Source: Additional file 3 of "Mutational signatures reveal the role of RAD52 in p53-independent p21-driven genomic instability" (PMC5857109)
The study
The authors use human cell lines without working p53 in which doxycycline switches on p21 (Tet-ON), and ask how prolonged p21 expression affects the ways cells repair or tolerate DNA damage.

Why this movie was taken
It belongs to the tests of translesion synthesis, in which specialised polymerases copy past DNA lesions. It shows the p21-induced condition (96 h of induction) in Saos2 cancer cells; a companion movie shows non-induced cells. Cells were transfected with GFP-tagged Polκ, a translesion polymerase; the single grey channel is taken to be this GFP signal. A pulsed 355 nm laser was applied along an 8 µm line inside the nucleus; the exact moment relative to the printed 0 sec is not stated. Widefield time-lapse, 63× water lens. The printed clock runs from 0 to 1227 sec over 410 frames, about 3 s apart. The scale bar's length is not given.

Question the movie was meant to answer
Does the GFP-Polκ signal change at the laser-damaged site in a p21-induced cell, and if so, when and by how much?

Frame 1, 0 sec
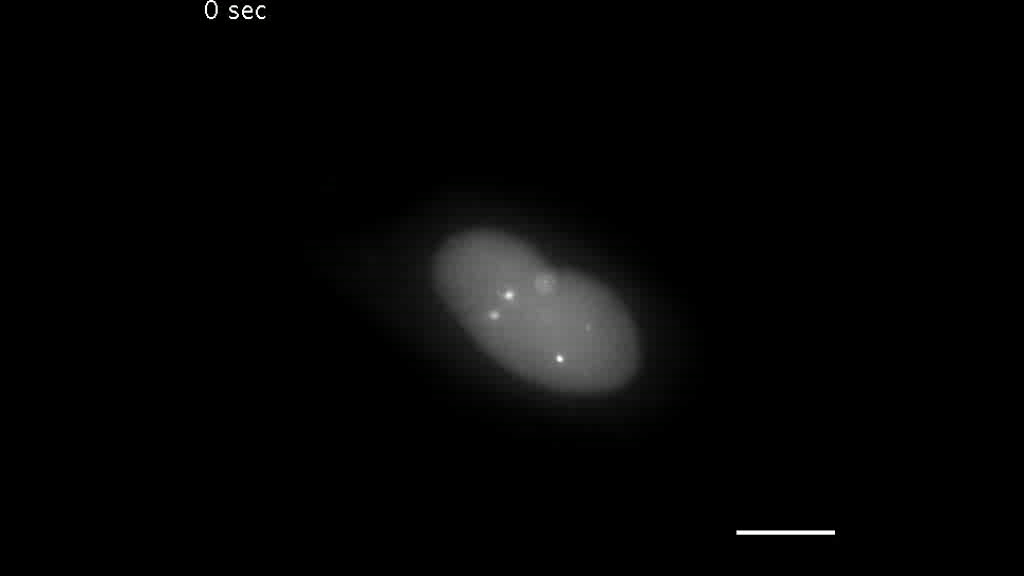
This is the nucleus of one Saos2 cancer cell, which lacks working p53 and has been making p21 for 96 h. Polκ is a Y-family polymerase whose roomy active site lets it copy past lesions that stall replicative polymerases. From other work, it docks on the PCNA sliding clamp, especially when RAD18 has ubiquitinated it, and it also fills gaps during nucleotide excision repair. p21 bears on this in two ways: it binds PCNA tightly and could keep polymerases off, yet prolonged p21 without p53 can deregulate replication and raise the demand for lesion bypass. The laser line tests which effect wins, by asking whether Polκ gathers on damaged chromatin.

At this moment most GFP-Polκ is spread through the nucleoplasm, a mobile pool available for recruitment, with very little in the cytoplasm, as expected of a nuclear protein. Three compact foci and a fainter one already hold concentrated Polκ. They could be sites of existing replication stress or damage, or clusters of overexpressed protein; without a PCNA or damage marker I cannot tell. A larger, weaker round body sits at an indentation of the nuclear envelope, its identity unknown. No line of Polκ crosses the nucleus, so either the laser has not fired or recruitment is not yet detectable.

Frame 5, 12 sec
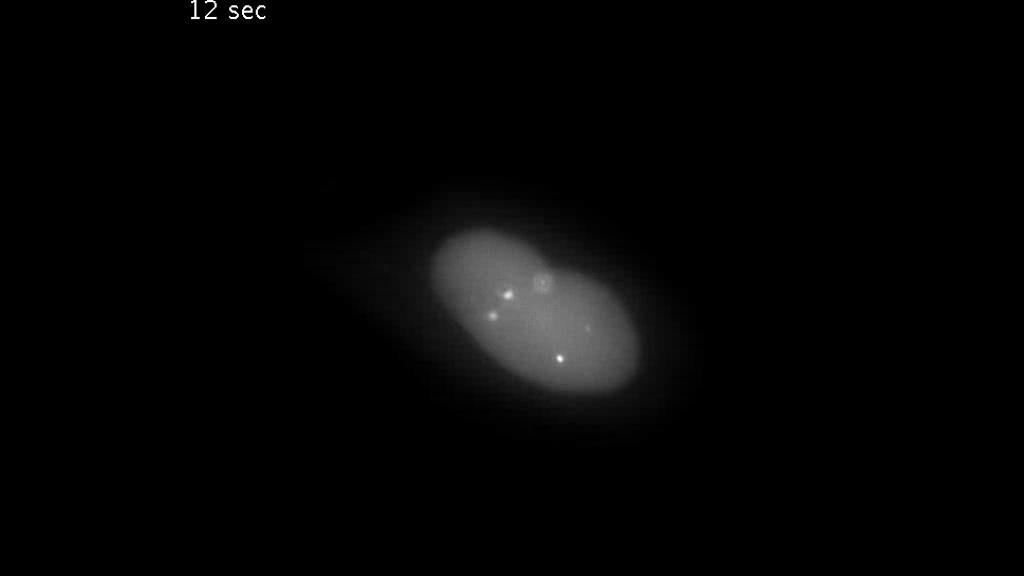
Polκ has not yet visibly redistributed. Over these 12 s the nucleoplasmic pool stays even, and no line of enriched or depleted Polκ appears across the nucleus. If the laser has already fired, too little polymerase has accumulated to rise above the diffuse pool. That would fit a recruitment that must wait for upstream steps, such as lesion processing, PCNA loading or PCNA ubiquitination, rather than one limited by diffusion, since a freely diffusing nuclear protein can cross the nucleus in seconds. If the laser has not fired, this is simply the baseline; the frames cannot separate the two.

The pre-existing foci keep their places and roughly their brightness, so Polκ there is held in stable structures on this timescale, though individual molecules could still be exchanging with the pool. The round body at the envelope indentation also persists. Nothing suggests the foci are giving up Polκ to a new site.

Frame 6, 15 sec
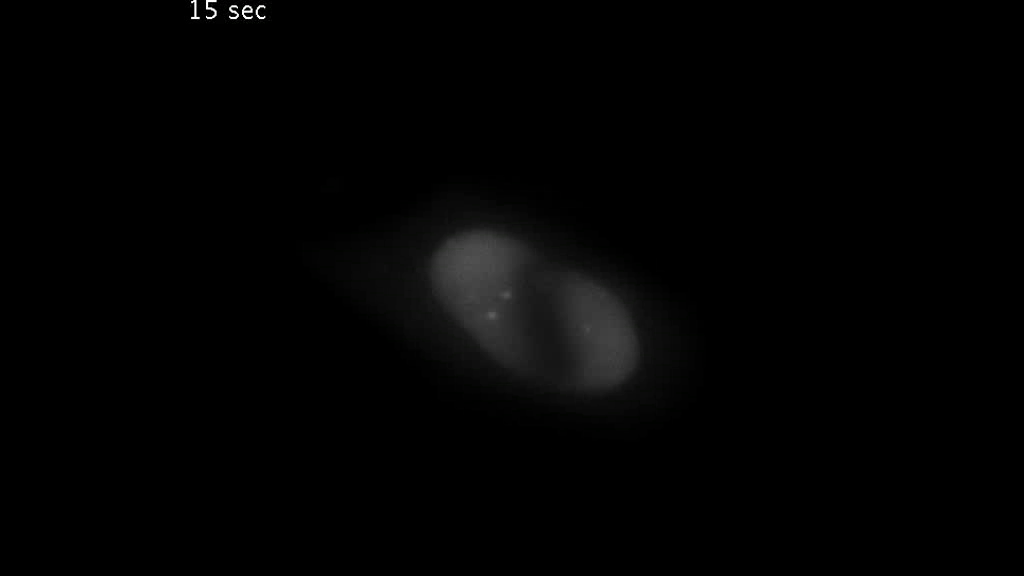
The laser has almost certainly just fired, destroying GFP fluorescence in a broad band across the middle of the nucleus. GFP absorbs some near-UV light, so this is most simply bleaching, with Polκ still present but unseen. Expulsion of Polκ from damaged chromatin would brighten the flanks, yet both nuclear ends dim too. That wider loss probably means mobile Polκ diffused through the beam and was bleached, though scattered light may contribute. The nuclear outline is unchanged, so gross rupture is unlikely.

The brightest focus and the round body at the envelope indentation lay in the band and are no longer detectable. Of the two neighbouring foci outside its core, the one nearer the band dims more, while the faint focus persists.

The earlier frames are therefore best read as pre-damage baseline, and their lack of a line says nothing about slow recruitment. Polκ shows no accumulation yet; diffusive refilling must be distinguished from true enrichment above the flanking nucleoplasm.

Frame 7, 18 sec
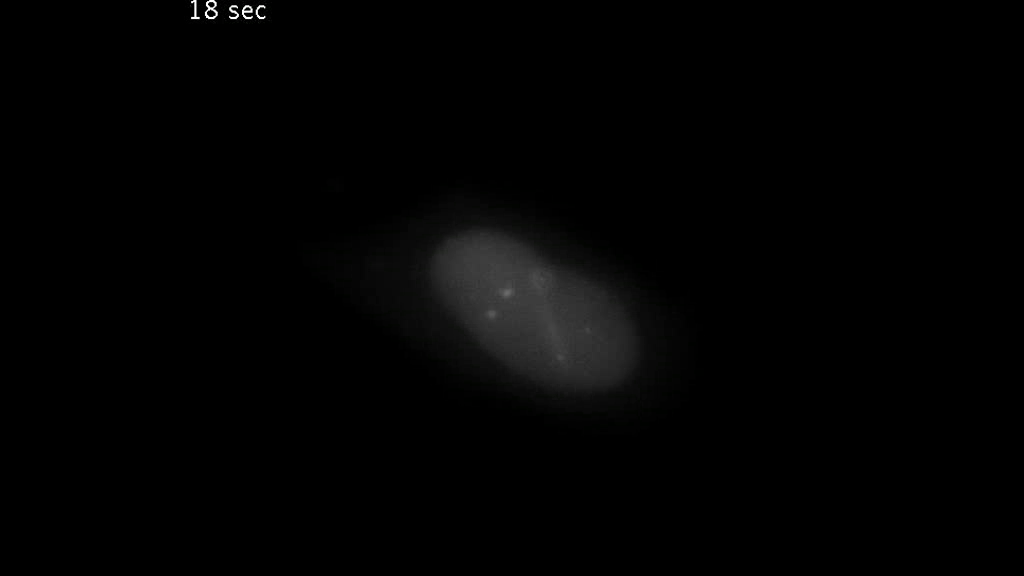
Mobile Polκ has refilled the bleached band within about 3 s, while both nuclear ends have dimmed as bleached and unbleached molecules mixed. This supports bleaching rather than lasting loss of the protein, and shows that most nucleoplasmic Polκ diffuses freely.

Polκ also seems to be starting to collect on the damage: a thin, faint line now stands slightly above the nucleoplasm on both sides, which refilling alone would not produce. No line was visible at 15 sec, which argues against an immediate laser-made fluorescent product, though one hidden or still developing then is possible. Such speed probably favours docking on factors already present or arriving early, such as XRCC1 or PCNA, over waiting for extensive new PCNA ubiquitination.

The round body at the envelope indentation and a weak focus at the line's other end are visible again, and the nearby dimmed focus has brightened. These structures therefore probably exchange Polκ with the pool within seconds.

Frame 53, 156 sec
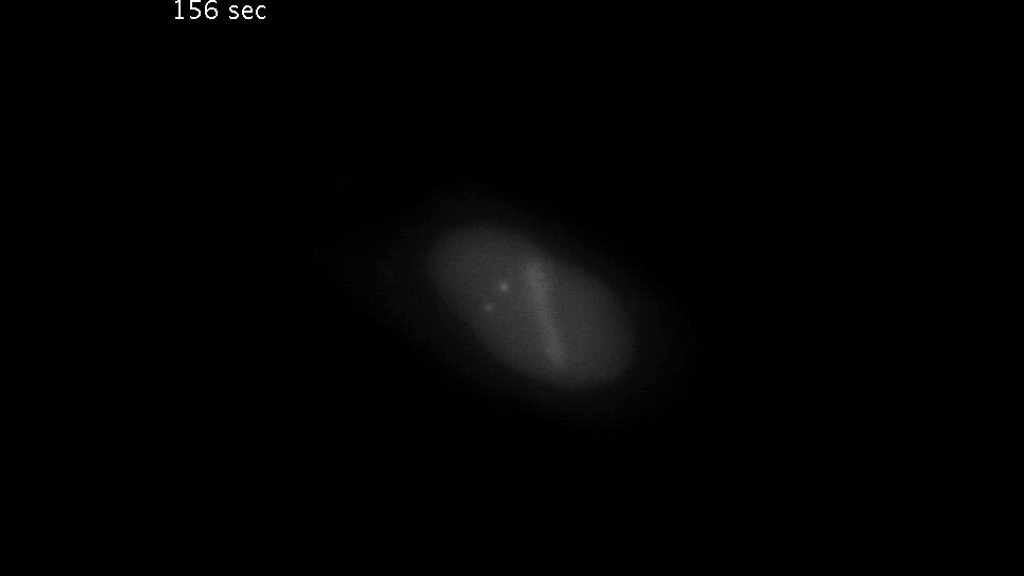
Polκ has accumulated along the whole laser track, so p21 in this cell, if induced as intended, does not abolish recruitment. Loading is fast and then slows: Polκ on the track stands about 17% above the flanking nucleoplasm at 18 sec, 36% at 42 sec and about 38% at its peak near 80–90 sec. It then falls to about 32% by 156 sec while the surrounding pool dims only slightly, so bleaching of a shared pool does not account for the fall. Some Polκ has probably been released as the first binding sites were processed, although a small change of focus could contribute.

The tens of seconds of rise leave time for PCNA loading, and perhaps some ubiquitination, to follow the first docking, though neither is visible here. The band also widens by roughly 15% after its first appearance; PARP-driven chromatin loosening, known at other laser tracks, could contribute, as could focus drift.

The two foci beside the track dim while staying in place, and the faint focus beyond it nearly disappears. Polκ may be leaving them, but the track is itself losing Polκ after 90 sec, so they are not visibly feeding it. The older focus on the track persists as a small spot within the band, and the round body merges with the band's other end.

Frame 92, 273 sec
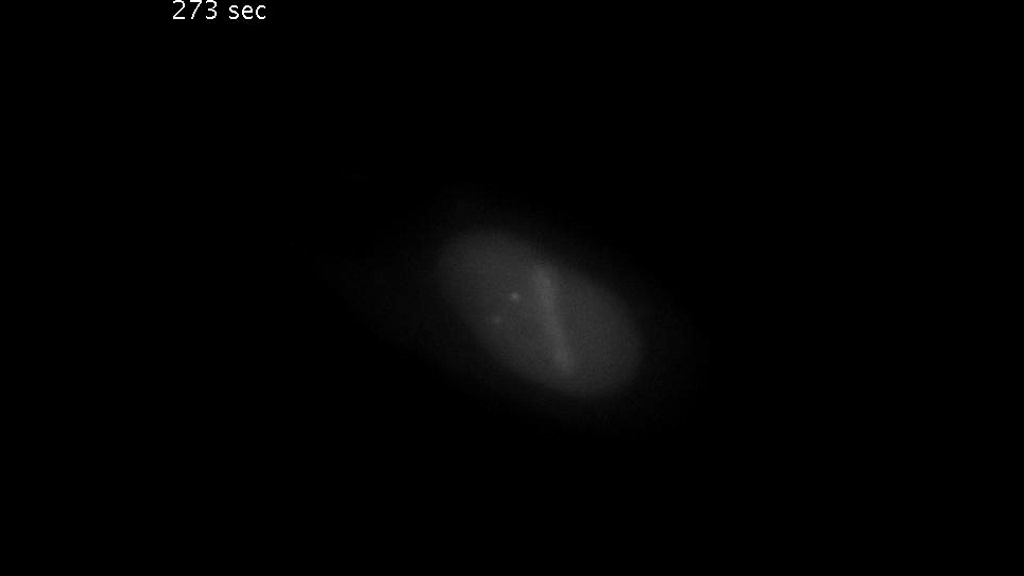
Polκ is still held on the laser track about four minutes after damage, with no second wave of recruitment. The band stays continuous and confined to its original path, and it dims slowly along with the surrounding nucleoplasm. Bleaching of the whole pool by imaging probably explains much of this. A slow net release is also possible, because the band's contrast may be slightly lower than at 156 sec. Since the mobile pool mixes within seconds, such a lasting band implies binding sites that remain available, probably with individual Polκ molecules exchanging on and off. Lesion processing or gap filling may be under way, but binding alone does not show synthesis.

The focus farther from the track fades more than its neighbour and shifts slightly relative to the band. That unequal loss is hard to explain by bleaching or uniform depletion of the pool. Local disassembly or movement out of focus is more likely, which weakens the idea that the foci are simply supplying Polκ to the damage.

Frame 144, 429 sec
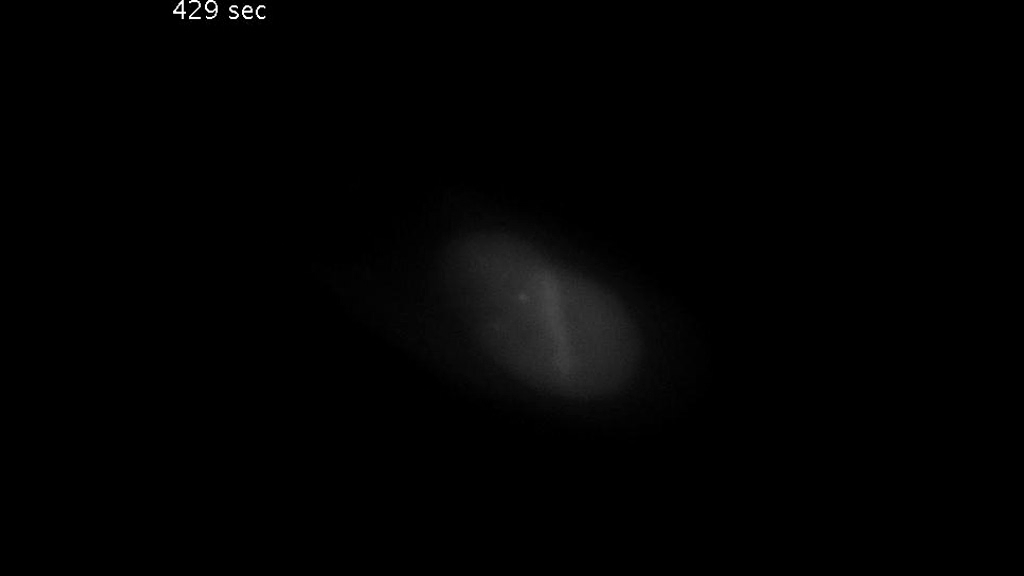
Polκ remains bound along the laser track nearly seven minutes after damage, so binding sites are still available in this p21-induced cell. The band stays continuous, with no new rise, and fades gradually. Because the surrounding nucleoplasm fades with it, imaging bleaching probably accounts for much of the loss; any net release of Polκ must be slow. The persistence could reflect unfinished lesion processing or PCNA that stays loaded, but this signal cannot tell them apart.

The focus farther from the track fades progressively until it is barely detectable, while its neighbour weakens but survives. The surviving focus also shifts slightly toward the track, the band becomes a little steeper, and the nuclear end on the foci's side grows dimmer and less sharply bounded. Together these suggest slight nuclear tilting or deformation, which makes loss of focus a stronger explanation for the fading focus, though disassembly remains possible. The small approach is no evidence that the focus is being drawn to the damage.

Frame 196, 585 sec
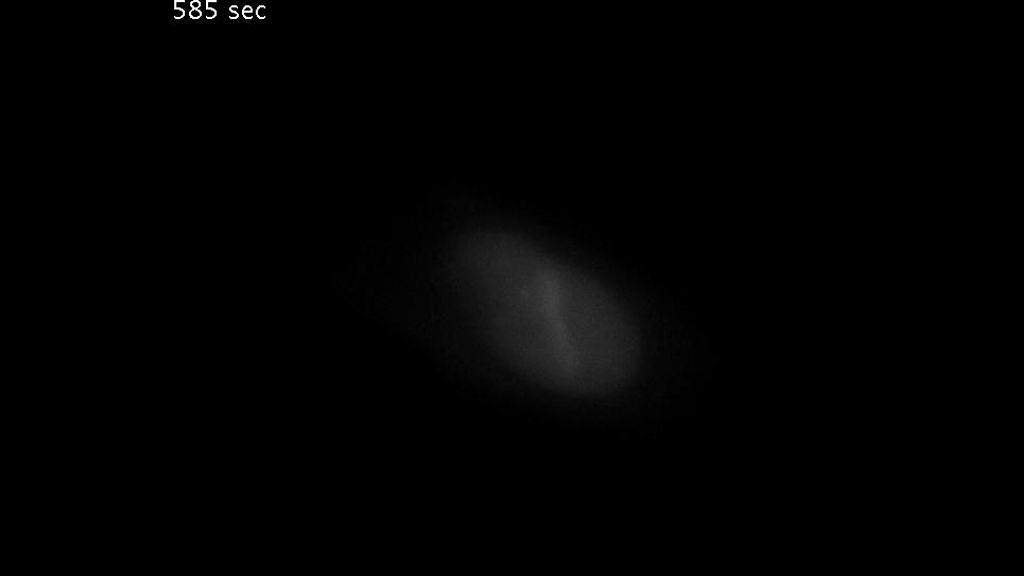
Polκ stays bound along the laser track about nine and a half minutes after damage, so this p21-induced cell still offers it binding sites. The band remains continuous, with no new rise. Band and nucleoplasm dim together, and Polκ on the track still stands about 27–28% above its surroundings, nearly the same as at 429 sec. That fits bleaching of a pool that exchanges with the track better than marked net release; the number of occupied sites has become almost steady.

The focus beside the track loses contrast slowly, flickering from frame to frame but still compact at 585 sec. Because it does not blur as it fades, gradual loss of Polκ from this structure is at least as likely as movement out of focus. The track gains no Polκ in the meantime, so there is no sign that the focus is supplying it. The track has also become steeper since it formed and has a slight bend. Chromatin carrying the damage has therefore probably shifted with gentle turning or deformation of the nucleus, rather than the polymerase spreading to new sites.

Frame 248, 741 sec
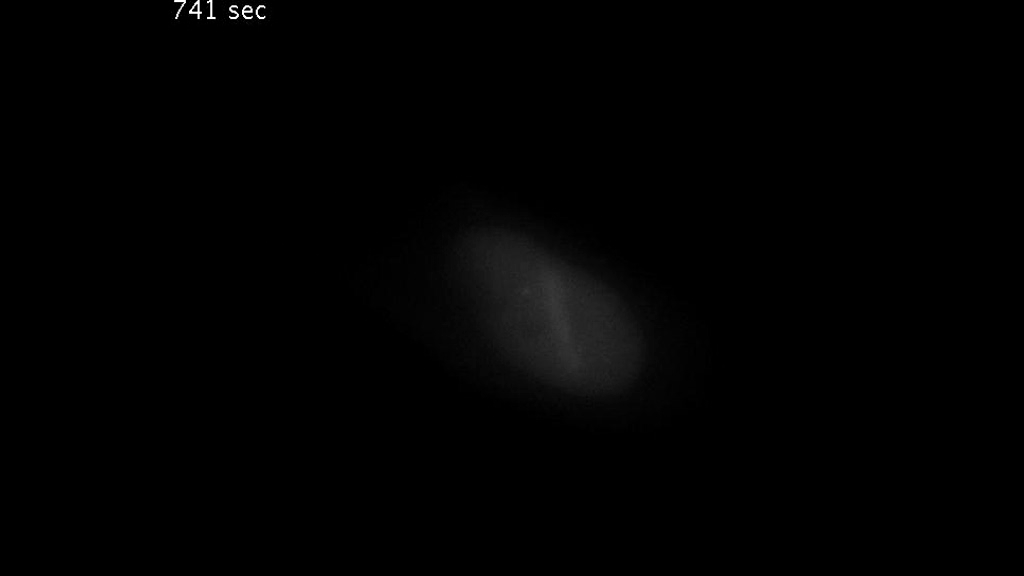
Polκ is still held along the laser track about 12 minutes after damage, with no new recruitment and no release that can be detected, so this p21-induced cell has not yet closed its binding sites. The band remains continuous and dims by 741 sec, but the surrounding nucleoplasm dims in proportion: Polκ on the track still stands about 28% above it, unchanged since 585 sec. Bleaching of a pool that exchanges with the track explains this simply. After the early peak and partial fall, loading and release now appear balanced, which is what unfinished repair or PCNA that stays loaded would give; the signal cannot tell these apart.

The focus beside the track remains detectable throughout, in nearly the same place relative to the band, and its contrast declines only a little further. Polκ therefore still concentrates there, with no visible transfer to the damage. The band keeps its path, with no sign of Polκ spreading along chromatin.

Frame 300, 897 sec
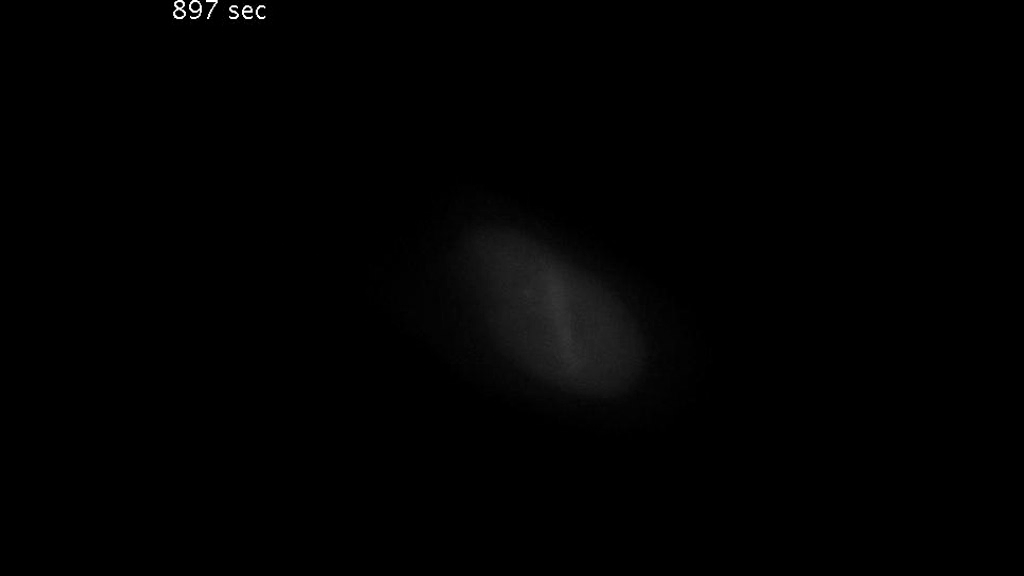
Polκ remains enriched along the laser track almost 15 minutes after damage, and the system is otherwise nearly unchanged. The band is still continuous and on the same path, with neither a new rise nor an abrupt loss. It dims in step with the surrounding nucleoplasm, so Polκ on the track still stands about 28% above its surroundings, as at 741 sec. This fits further bleaching of a pool that probably exchanges with the track, with little or no net release over these minutes. Binding sites therefore outlast the rapid loading phase of the first minute, but whether p21 prolongs or strengthens this retention needs the non-induced cell for comparison.

The focus beside the track stays faintly concentrated at about 10% above its surroundings, flickering between frames but not visibly emptying and not approaching the band. This older site and the damage thus both retain Polκ, without a visible transfer from one to the other.

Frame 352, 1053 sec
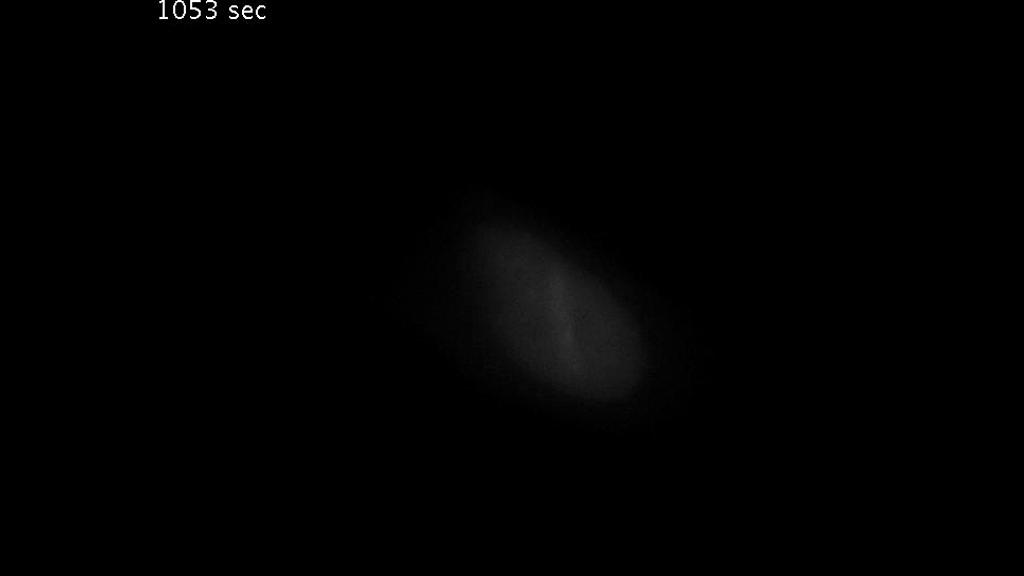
Polκ is still enriched along the laser track about 17 minutes after damage, so binding sites remain open in this p21-induced cell, and the system has otherwise changed little. The band keeps its path across the nucleus without a new rise or abrupt loss. It dims together with the nucleoplasm, as expected if bleached molecules keep mixing between the track and the mobile pool, and Polκ on the track still stands about 28–29% above its surroundings. The occupied share of sites has therefore held nearly constant since about 585 sec: release through gap filling or PCNA unloading is either very slow or matched by new binding.

The focus beside the track stays detectable through the interval at slightly under 10% above its surroundings, weak enough to flicker in single moments. Some Polκ stays concentrated there, so the damage has not emptied this older site.

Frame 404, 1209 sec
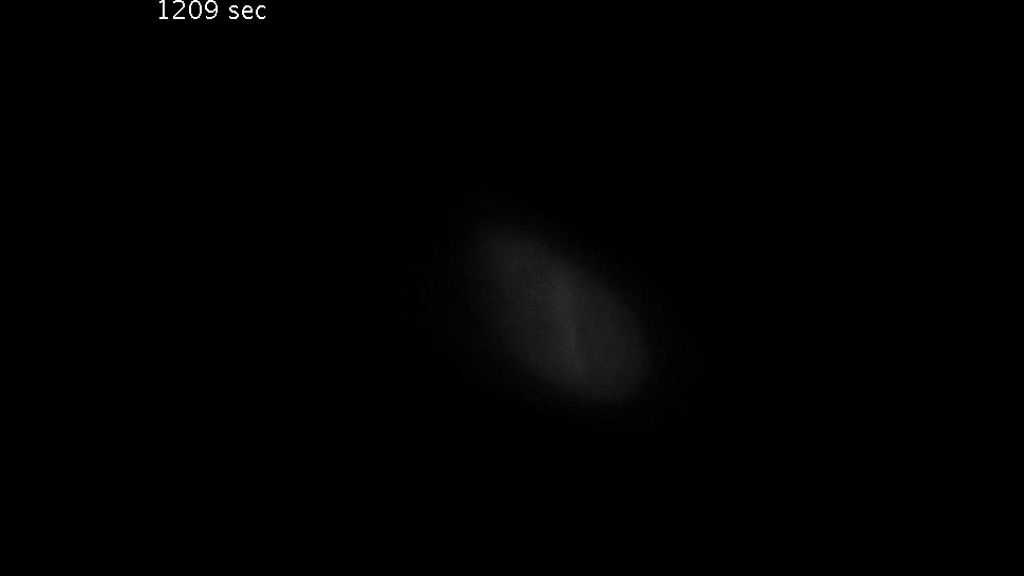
Polκ is still held along the laser track nearly 20 minutes after damage, so this p21-induced cell has not closed its binding sites. The system otherwise changed little: the band is dim because the whole pool has bleached, but it is continuous on the same path and Polκ there still stands about 27–28% above its surroundings, with no new rise or abrupt release. Continued bleaching of an exchanging pool remains the simplest explanation for the falling signal. The focus beside the track is weak and is lost in some moments, yet Polkκ remains slightly concentrated there on average, so this older site has not disassembled completely.

Over the whole movie, Polκ loads within about a minute, gives up roughly a quarter of its peak enrichment by about 500 sec, and is then retained almost steadily. p21, if induced as intended, therefore does not completely block recruitment. It could still reduce loading by competing for PCNA, or raise it through extra demand for lesion bypass; one cell without its non-induced counterpart cannot decide between these. Retention also does not show that Polκ is copying past lesions.

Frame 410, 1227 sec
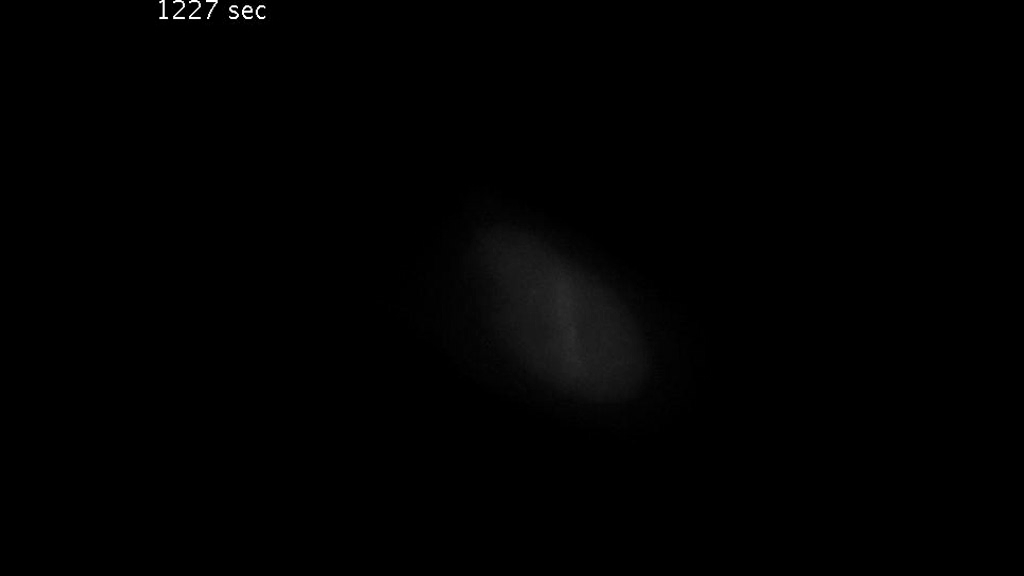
Polκ remains enriched on the laser track at the end of the movie, about 20 minutes after damage, and the system did not visibly change over these last 18 s. The band stays continuous on the same path, about 27% above the surrounding nucleoplasm, and its small variations are no larger than the flicker between moments. Binding sites in this p21-induced cell therefore still hold Polκ, most simply through continued exchange with the mobile pool. No final release marks the end of repair. Of the older foci only the one beside the track is still traceable, faintly and not in every moment, so Polκ has neither fully left it nor visibly moved from it to the damage.

